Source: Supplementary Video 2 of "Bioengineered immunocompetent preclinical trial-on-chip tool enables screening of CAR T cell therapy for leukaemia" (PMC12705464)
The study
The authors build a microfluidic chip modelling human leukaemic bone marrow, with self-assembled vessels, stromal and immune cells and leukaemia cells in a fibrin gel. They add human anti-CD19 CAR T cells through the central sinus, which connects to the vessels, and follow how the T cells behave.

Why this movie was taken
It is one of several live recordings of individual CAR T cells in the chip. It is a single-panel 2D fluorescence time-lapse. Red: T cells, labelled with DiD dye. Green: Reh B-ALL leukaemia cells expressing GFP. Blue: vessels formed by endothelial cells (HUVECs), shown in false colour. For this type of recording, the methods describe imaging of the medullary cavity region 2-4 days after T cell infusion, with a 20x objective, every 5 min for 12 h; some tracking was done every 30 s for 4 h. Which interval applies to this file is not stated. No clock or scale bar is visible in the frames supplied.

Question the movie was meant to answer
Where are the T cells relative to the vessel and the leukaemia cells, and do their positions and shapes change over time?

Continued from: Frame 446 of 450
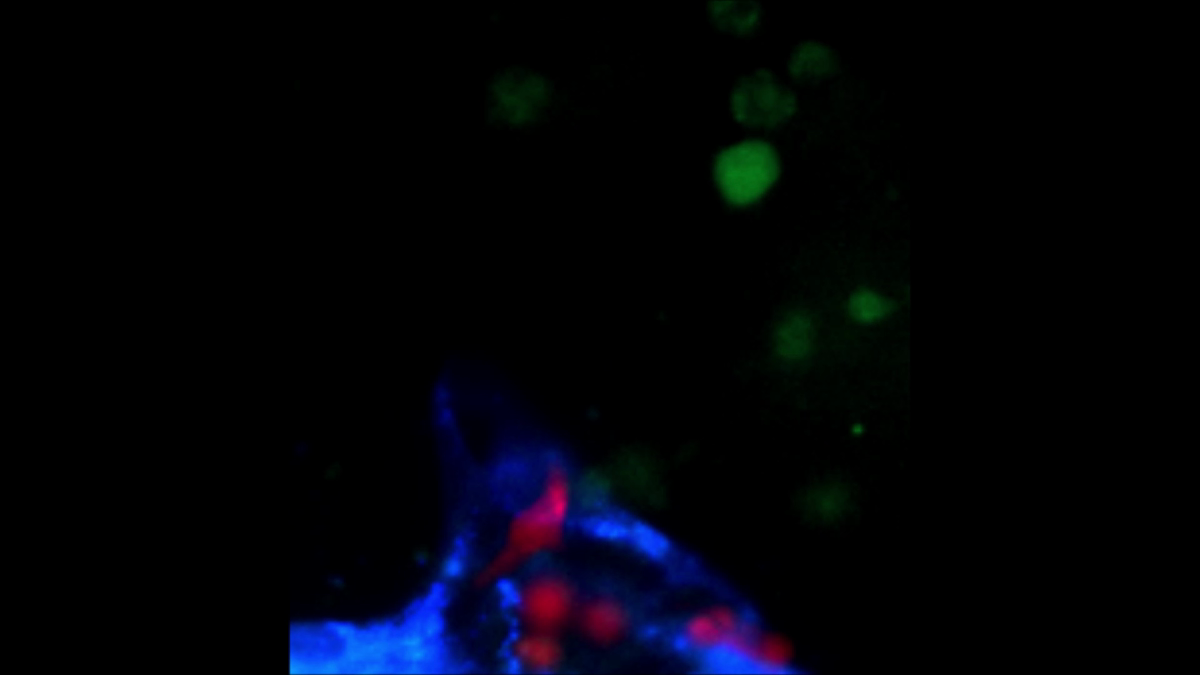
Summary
The chip places CAR T cells, perfusable endothelium and CD19-bearing Reh cells in one fibrin matrix, so a T cell must adhere, cross the wall, search and then recognise its target. Times are frame numbers: the file holds 90 distinct images, each shown for five frames, and their interval is not stated. At the start, most T cells lay round within the vessel outline, while one was already in the gel. That cell migrated amoeboidly, probably by actin protrusion and myosin contraction, at about a third of a round T cell's width per image. It extended competing fronts (36-61), turned toward the Reh side (86-91), stalled (116) and repolarised toward the vessel (131-146). It then blurred and recovered, probably by changing depth (156-226), and ran to the tapered endothelium (226-236). It moved over the wall and mostly inside the outline (256-326), pushing a round T cell aside, then shuttled outward, inward and outward again (356-446). Meanwhile T-cell signal passed outward across the side wall twice: a dim T cell did so completely in projection (261-311), and a second became a dumb-bell astride the wall (341-446). The brightest Reh cell kept changing shape but stayed GFP-positive. In the paper's killing movie a Reh cell in T-cell contact loses its GFP between successive images; nothing like that happened to this cell.

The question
The movie answers this largely. T-cell position and shape clearly change. The gel cell goes from elongated with a tail (91) to a blurred oval (166), then to a lobed body inside the outline (291) and a wedge over endothelium (446). Several other T cells stay mostly round within the outline, while those at the side wall stretch across it. Relative to leukaemia cells, the gel cell stays about two or more cell widths from the brightest Reh cell and passes beside the faint one at the wall (256, 381, 446) without clear arrest. The movie cannot show whether T cells are in, above or below the vessel, so crossing in either direction remains probable at best.

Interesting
1. A T cell moved from gel to vessel and shuttled at one endothelial site (236-446). It displaced a round T cell by half a width, so both probably lay at one depth. This could be reverse transmigration through an existing gap, or crawling over or beneath the endothelium, as T cells do after crossing (PMC5810271). I am confident of the route in projection, not of crossing. Confocal stacks with VE-cadherin and basement-membrane labels would decide.

2. Two T cells used the same side wall in succession, and the second drew back and tried again (261-446). A shared gap, local adhesion or chemokine, or chance could explain this. Outward passage is moderately certain. Stacks and ICAM-1 or chemokine-receptor blockade would test it.

3. The gel T cell passed close to a faint Reh cell three times without clear arrest, and that cell's GFP held steady. They may lie at different depths, or CD19, CAR or activation may be low. Confidence is low. Three-dimensional imaging with calcium and CD19 reporters, alongside CD19-negative Reh cells, would separate these.

4. The brightest Reh cell repeatedly made and absorbed a knob at one pole, then rounded up (51-446), without visible T-cell contact. This could be stable cortical polarity, attempted migration or, late on, mitotic rounding. The shape cycle is moderately certain, its cause is not. Actin and DNA reporters and T-cell-free controls would test it.

